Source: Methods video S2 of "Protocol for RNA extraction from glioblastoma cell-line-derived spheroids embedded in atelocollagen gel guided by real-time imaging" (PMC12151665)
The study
The authors describe how to grow spheroids of the human glioblastoma line SF126, embed them in atelocollagen (a low-immunogenic type I collagen derivative), follow them live, and collect total RNA from the whole gel at a time point chosen from the imaging. Spheroids that are not embedded serve as the control and are filmed in a separate movie.

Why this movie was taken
It is the example of the test condition. 8,000 SF126 cells were left 3 days in a round-bottom ultra-low attachment well to form one spheroid; most of the medium was then replaced with cold atelocollagen solution (4 mg/mL stock with 1% serum), which was gelled for 2 h at 37°C. No drug and no fluorescent marker: single-panel phase contrast, 4× objective, IncuCyte Zoom, one image per hour. The printed clock runs from day 0, 12:00 to day 2, 1:00; what its zero marks is not stated. Scale bar 800 µm; field 4.25 × 3.17 mm.

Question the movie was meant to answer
What happens over time to the spheroid and its cells, and to the area they occupy, when embedded in atelocollagen gel?

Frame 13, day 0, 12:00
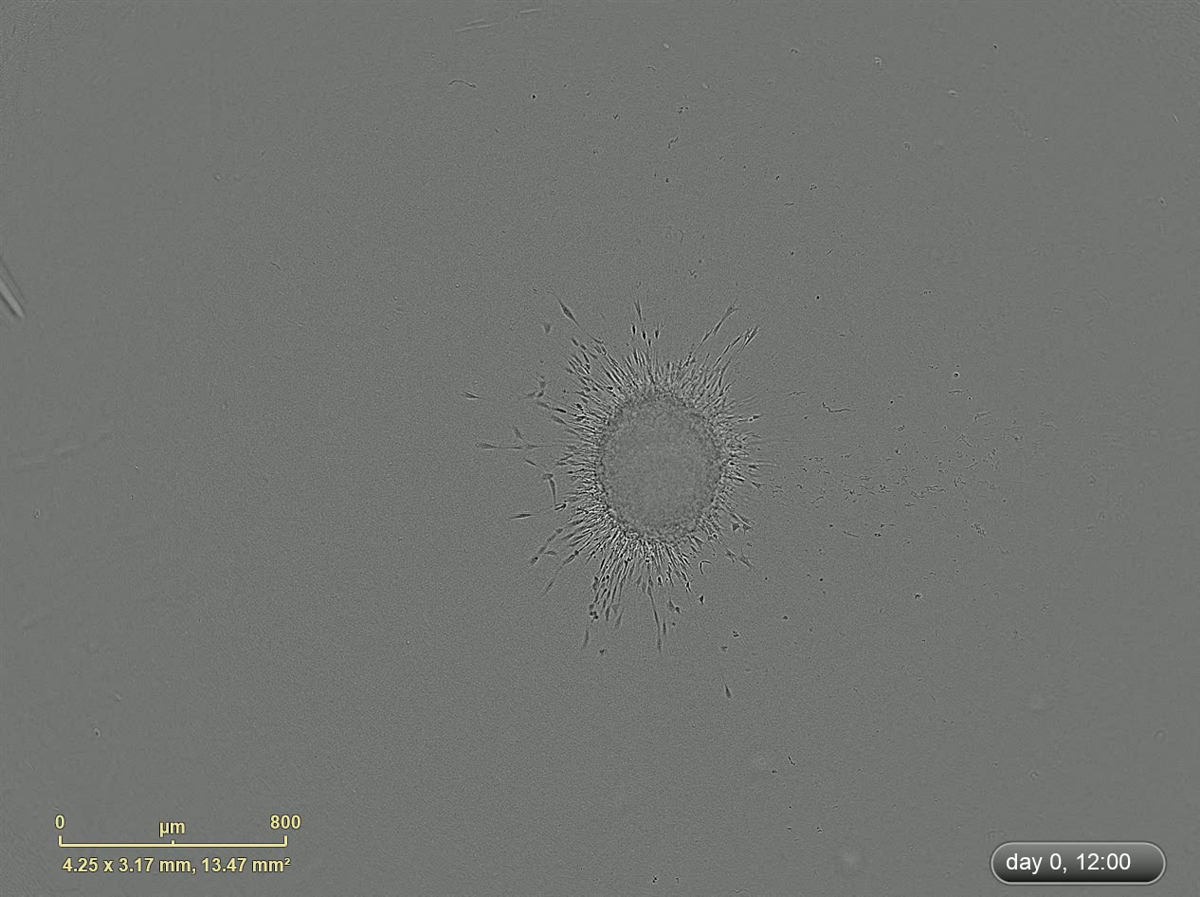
The system is a ball of SF126 glioblastoma cells, held together by cell-cell adhesion and now surrounded by a fibrillar type I collagen matrix. In the low-attachment well the cells could grip only one another; the gel gives them something to pull on. In other glioma and collagen work, cells bind collagen through integrins such as α2β1, extend actin-rich protrusions, contract with myosin II and squeeze or digest their way between fibrils. The movie tests whether the spheroid stays compact or releases its cells into the gel, and how much area they come to occupy. With no marker, phase contrast reports shape and position, not gene expression or viability.

Invasion began over the preceding hours: the ball is smooth at 0:00, bears short protrusions by 3:00 and a first corona by 6:00. At 12:00 a dense, rounded core about 450–500 µm across persists inside a corona of spindle-shaped cells pointing outward, a polarised, mesenchymal-like shape. Leaders reach roughly 300–400 µm from its edge and a few cells lie separate, farther out. Small particles in the gel have meanwhile been sliding toward the core, at about 25 µm/h on the flank where the corona is short and about half that on the opposite side. Because both sides converge, the cells are probably hauling the matrix in, as glioblastoma spheroids do in other collagen gels (PMC7192581), and cells on the short flank advance against the greater inflow. The radial alignment probably reflects migration along fibres tensed by this traction, though the fibres themselves are not resolved.

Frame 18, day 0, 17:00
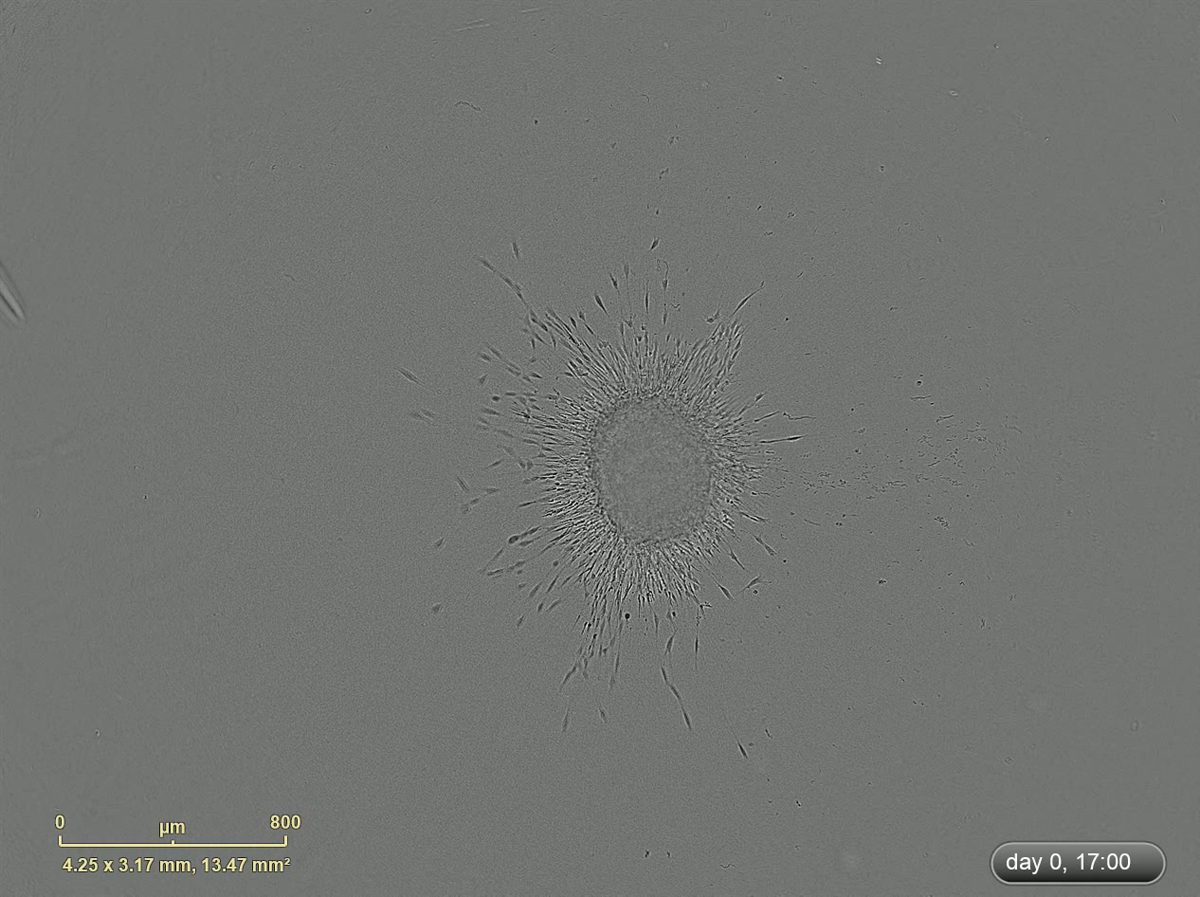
The SF126 cells keep moving out of the spheroid into the collagen while pulling that collagen inward. Leaders now lie roughly 550–650 µm from the core edge above and below it, and the dense core stays about the same size. One detached cell, pointing away from the core, advances steadily by about 220 µm in 5 h, or 40–45 µm/h. That steady displacement marks migration; division adds cells but would hardly move the front this far so soon.

Over the same 5 h, particles in the gel beside the lagging flank slide about 135 µm toward the core, and those on the opposite side about 60 µm the other way, also toward it. Drift would carry both sides together, so cell traction is the probable cause. In fibrosarcoma spheroids such inward bead movement needs myosin II and largely β1 integrin (PMC4791242). The lagging flank has begun to send out longer cells but still trails, at least partly because the matrix there is being carried inward fastest.

Behind the leaders, more spindle cells fill the corona, and some follow in single file, perhaps along fibrils the leaders have pulled into line or tracks they have opened by proteolysis. Cells separating at the front suggest weak cell-cell adhesion there. Several outer cells are out of focus, consistent with invasion at different depths in the gel.

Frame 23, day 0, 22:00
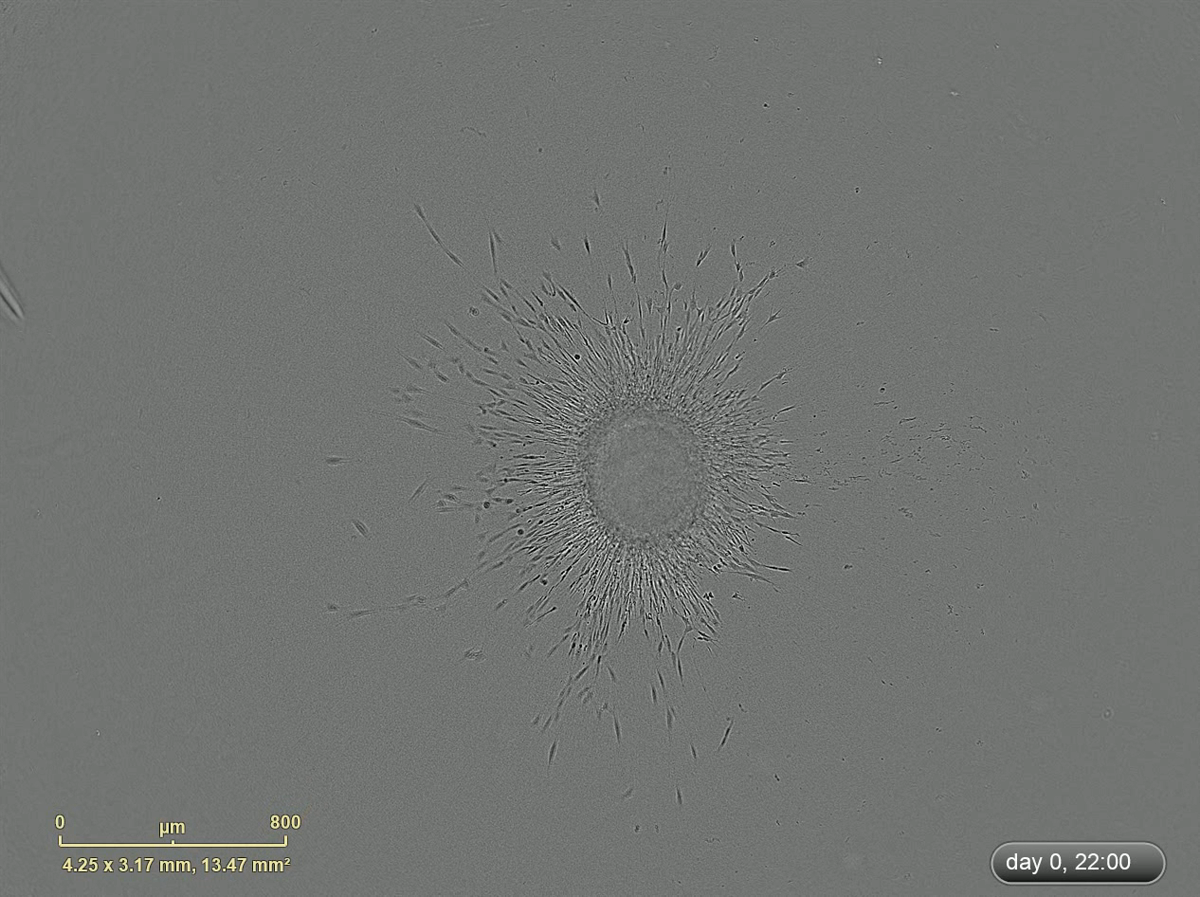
The SF126 cells are still invading without slowing, and dispersal reaches most sides. The farthest cells now lie about 900–1,000 µm from the core edge. One leader, followed by a second cell in line, moved out steadily by roughly 270–290 µm, or 55–60 µm/h, at least as fast as the detached cell measured earlier. On another side, several cells have strung out into a long, curving file. Such files are what matrix remodelled by leaders would produce, though cells sharing a pre-existing weak path would look the same.

The gel keeps converging on the spheroid. Particles beyond the lagging flank shift another 130 µm inward, and those above, below and opposite shift roughly 60–110 µm, so traction acts all round but moves the matrix most on one side. The lagging flank has filled with radial cells yet reaches only about 300 µm; relative to the matrix sliding past them, these cells have probably travelled considerably farther.

The compact corona has widened and its spindles are more spread out, so cells are separating as they leave. The core has barely changed size, so the leavers probably come mainly from its outer layers, perhaps with division replacing some. The few rounded cells among the spindles could be dividing or dying; phase contrast cannot settle which.

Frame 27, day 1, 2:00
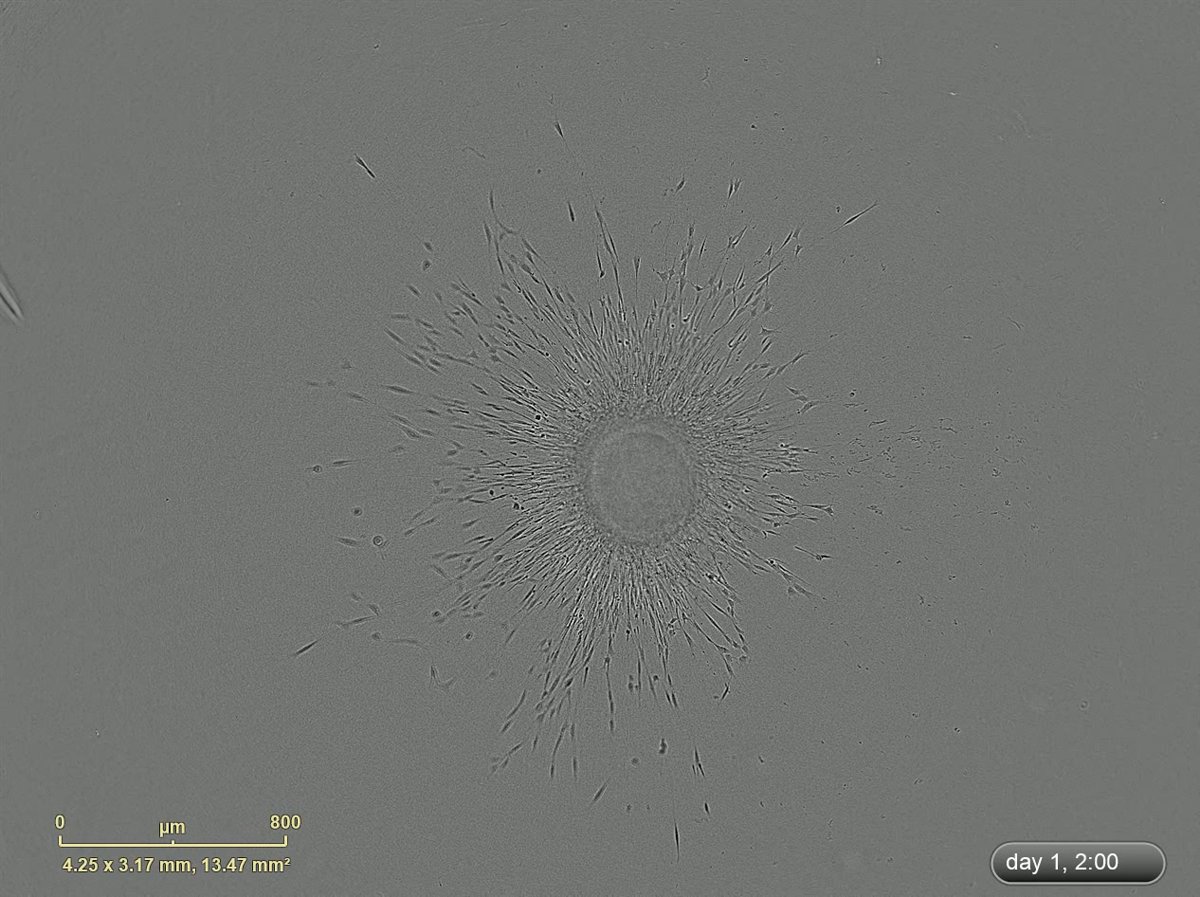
The SF126 cells keep invading and keep hauling the collagen in. Small particles in the gel beside the lagging flank shift toward the core by roughly 100 µm, the same rate as before, and those on the opposite side by only about 30–50 µm. Actomyosin traction, transmitted through integrins, remains the probable cause. Cells on the lagging flank now reach about 350–450 µm, so their gain in distance understates how far they have moved through the matrix.

The fast leader moves steadily outward by another 250 µm or so, about 60–65 µm/h, reaching nearly 1,300 µm from the core edge. It now appears as two bodies in line, joined by a thin strand and drawing together by 2:00; these could be two cells travelling in tandem, or one long cell with a swollen leading tip. The next cell in the line has been left behind, and the long curving file elsewhere has broken into scattered cells, so any shared track was not binding. Behind them the corona widens and loosens. The core looks slightly smaller, suggesting cell loss or compaction, but the change is near measurement error. A few rounded outer cells remain ambiguous between division and death.

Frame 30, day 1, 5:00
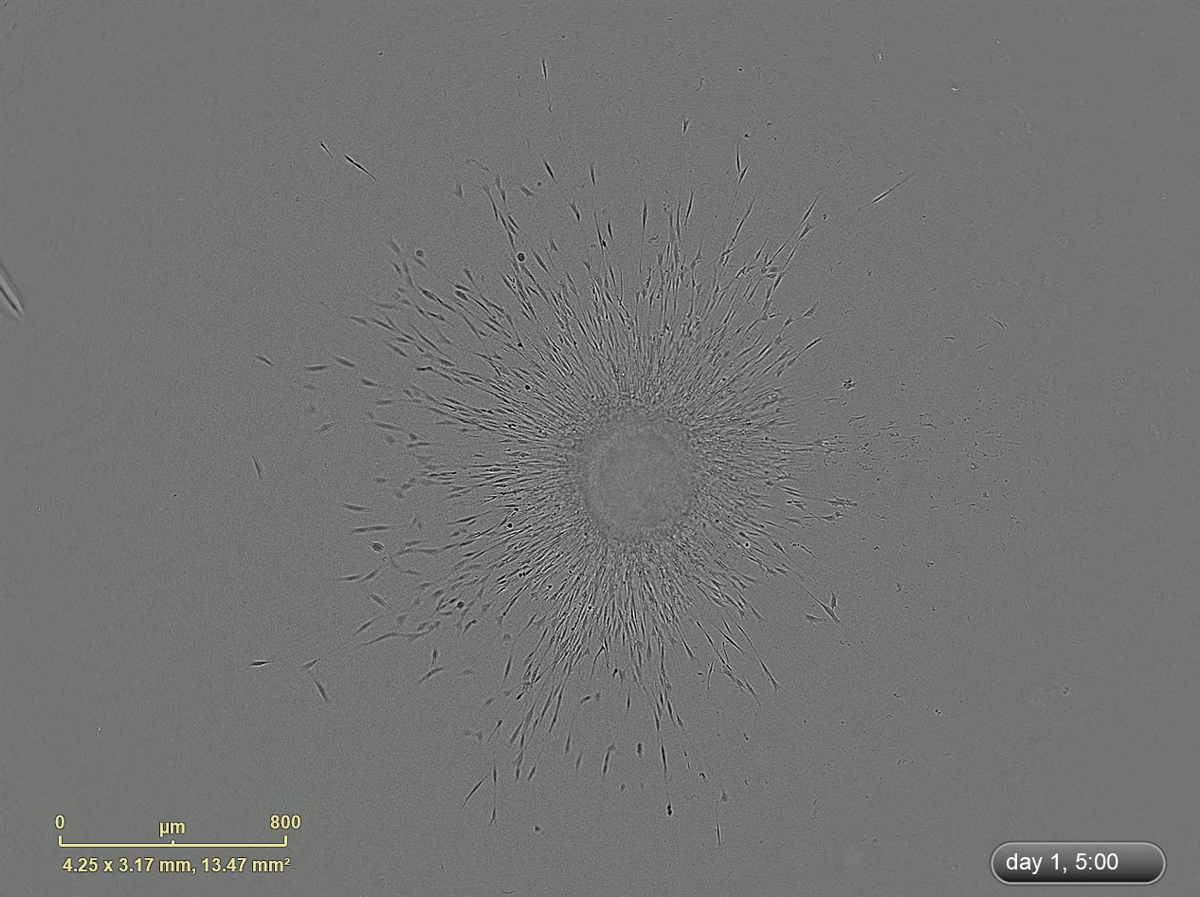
The SF126 cells keep invading, and one cell at the very front rounds up inside the collagen as if to divide. The fast leader and the body behind it lie side by side at 3:00, so they are probably two cells rather than one. At 4:00 one of them is a compact, dark, round body still trailing a thin fibre, a shape typical of a migrating cell that rounds for mitosis without losing its anchorage. By 5:00 it has become a long spindle with two lobes, behind its thinner companion. The lobes may be two daughters still in line, but a single cell that rounded and stretched out again would look similar, so division is possible rather than shown. The front cell lies about 1,400 µm from the core edge, while the two-lobed one has barely moved. Other cells that round up remain ambiguous.

Migration still drives the spread: another leader, ahead of the spheroid's top, advances by about 210 µm, or 70 µm/h, far more than division could add. The lagging flank also extends, to roughly 450–600 µm, while particles ahead of it shift inward by another 70 µm, so traction on the gel continues. The core shows no clear further shrinkage, and the corona continues to loosen.

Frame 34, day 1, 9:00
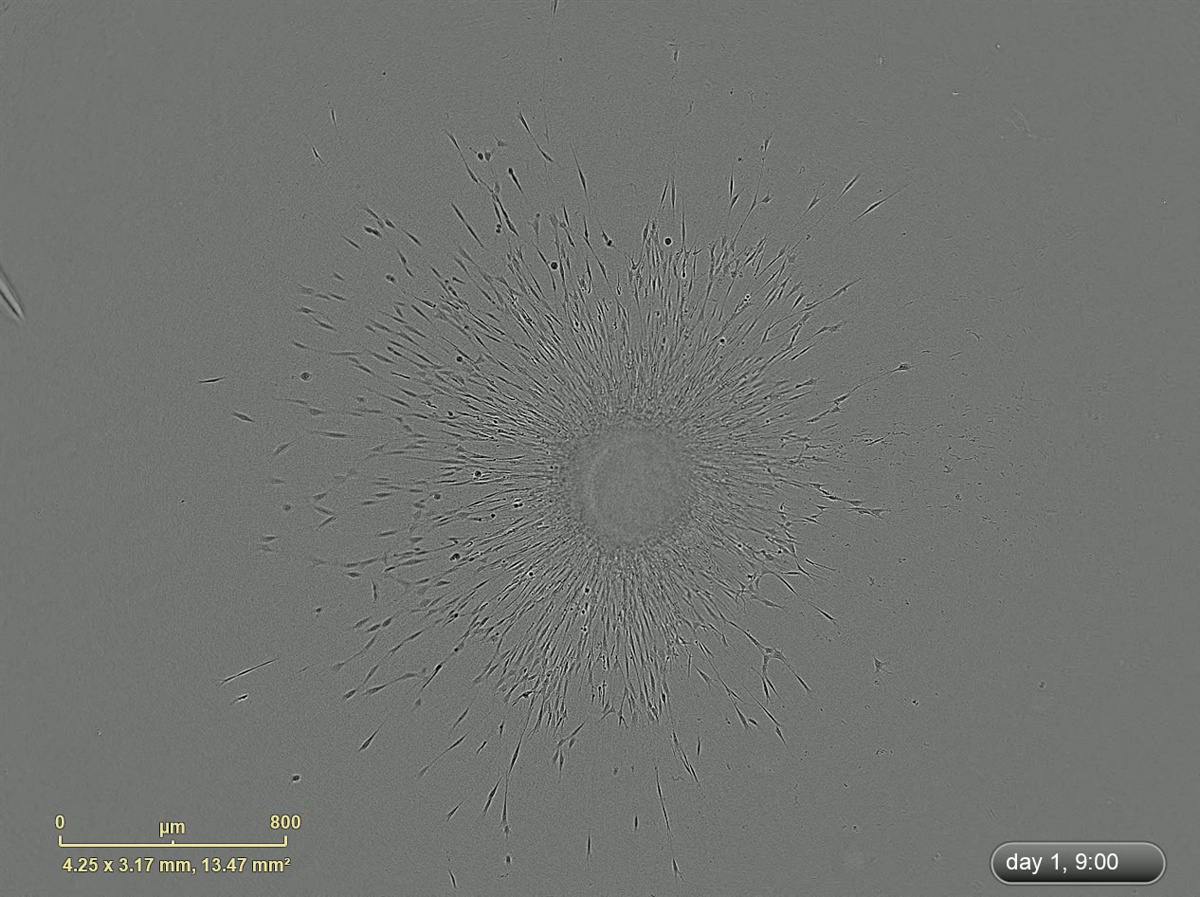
The SF126 cells keep invading at an undiminished pace, and the first have now reached the edge of the imaged area. Two leaders ahead of the spheroid's top advance 235–255 µm, about 60 µm/h; the farther lies roughly 1,450–1,500 µm from the core edge, so area measured in this field will soon underestimate dispersal. The spindles behind it are longer and more widely spaced. On the lagging flank most fronts sit about 500–650 µm out, with isolated cells near 800 µm, although the gel ahead of them shifts inward by another 90 µm or so.

The two-lobed spindle at the far front separates by 6:00 into two bodies about 200 µm apart, beside the same companion: three cells now stand where two did, and no other cell was within an hour's reach. This makes division inside the collagen the best reading of the earlier rounding. One presumed daughter falls back, while the other and the companion gain little ground and turn off the core's axis, perhaps because they lie beyond the aligned matrix. Elsewhere in the corona, rounded cells mostly do not persist at the same spot from hour to hour. Such transience favours mitotic rounding over death, without excluding some deaths. The core looks no smaller, perhaps broader with a softer rim, which weakens the shrinkage idea; focus could contribute.

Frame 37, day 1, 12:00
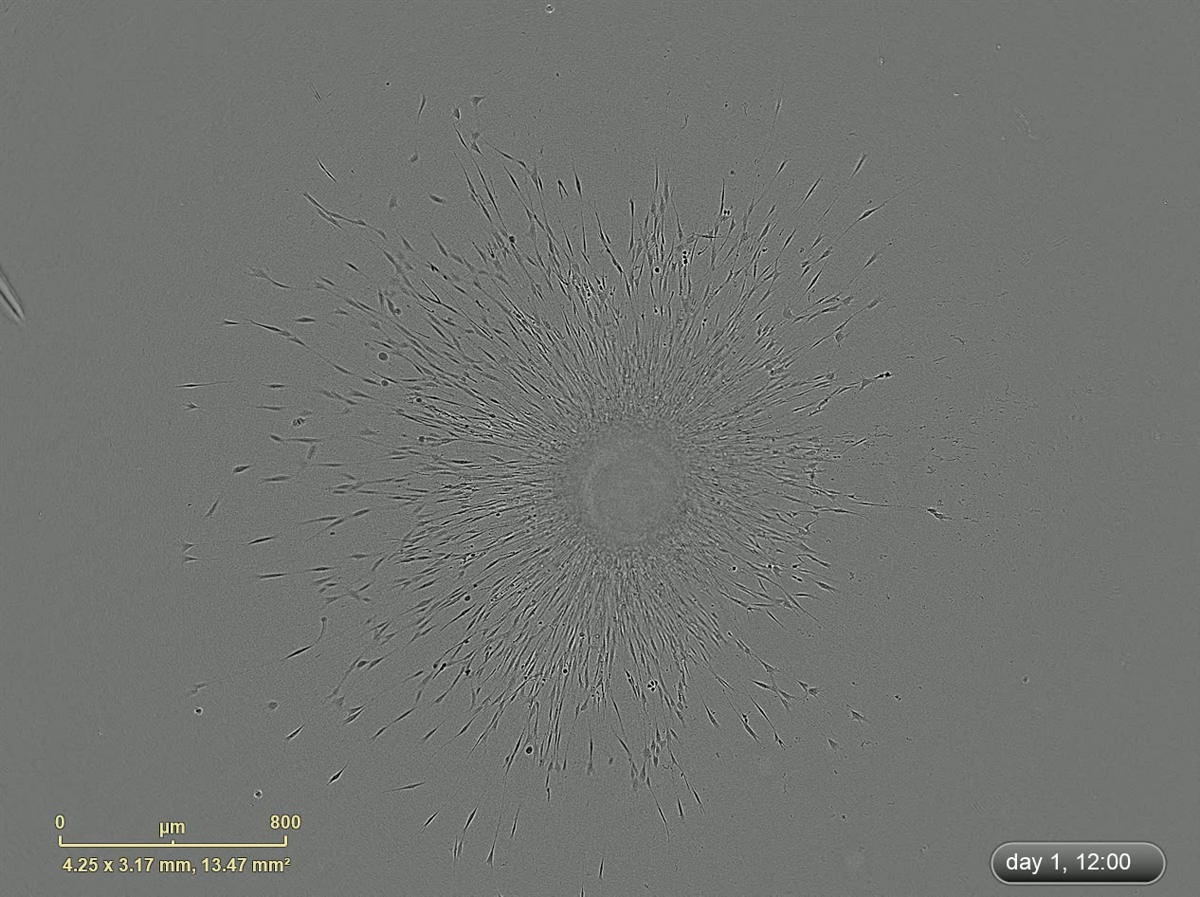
The SF126 cells keep invading, and enough now cross the upper and lower borders of the field that any area measured here is a minimum. One leader ahead of the spheroid's top runs out of view at about 90 µm/h, while another stalls at the border, where a rounded body, probably the same cell, sits at 12:00. Fronts on the best-invaded flank gain roughly 170–250 µm. Speed therefore varies among cells: some outliers stall or drift sideways, perhaps because they have fewer aligned fibres to follow.

On the lagging flank one leader advances about 190 µm, to roughly 850 µm from the core edge. Particles ahead of it still shift toward the core by about 60 µm, so traction probably reaches well beyond the cells. Nearby, another leader moves back by about the same distance as the particles around it, so it is probably carried by the gel rather than reversing, and at 12:00 it becomes two compact, touching bodies. Similar pairs in the corona make division the likelier reading, though fragmentation in death remains possible. The core shows no clear size change, supporting neither net loss nor growth.

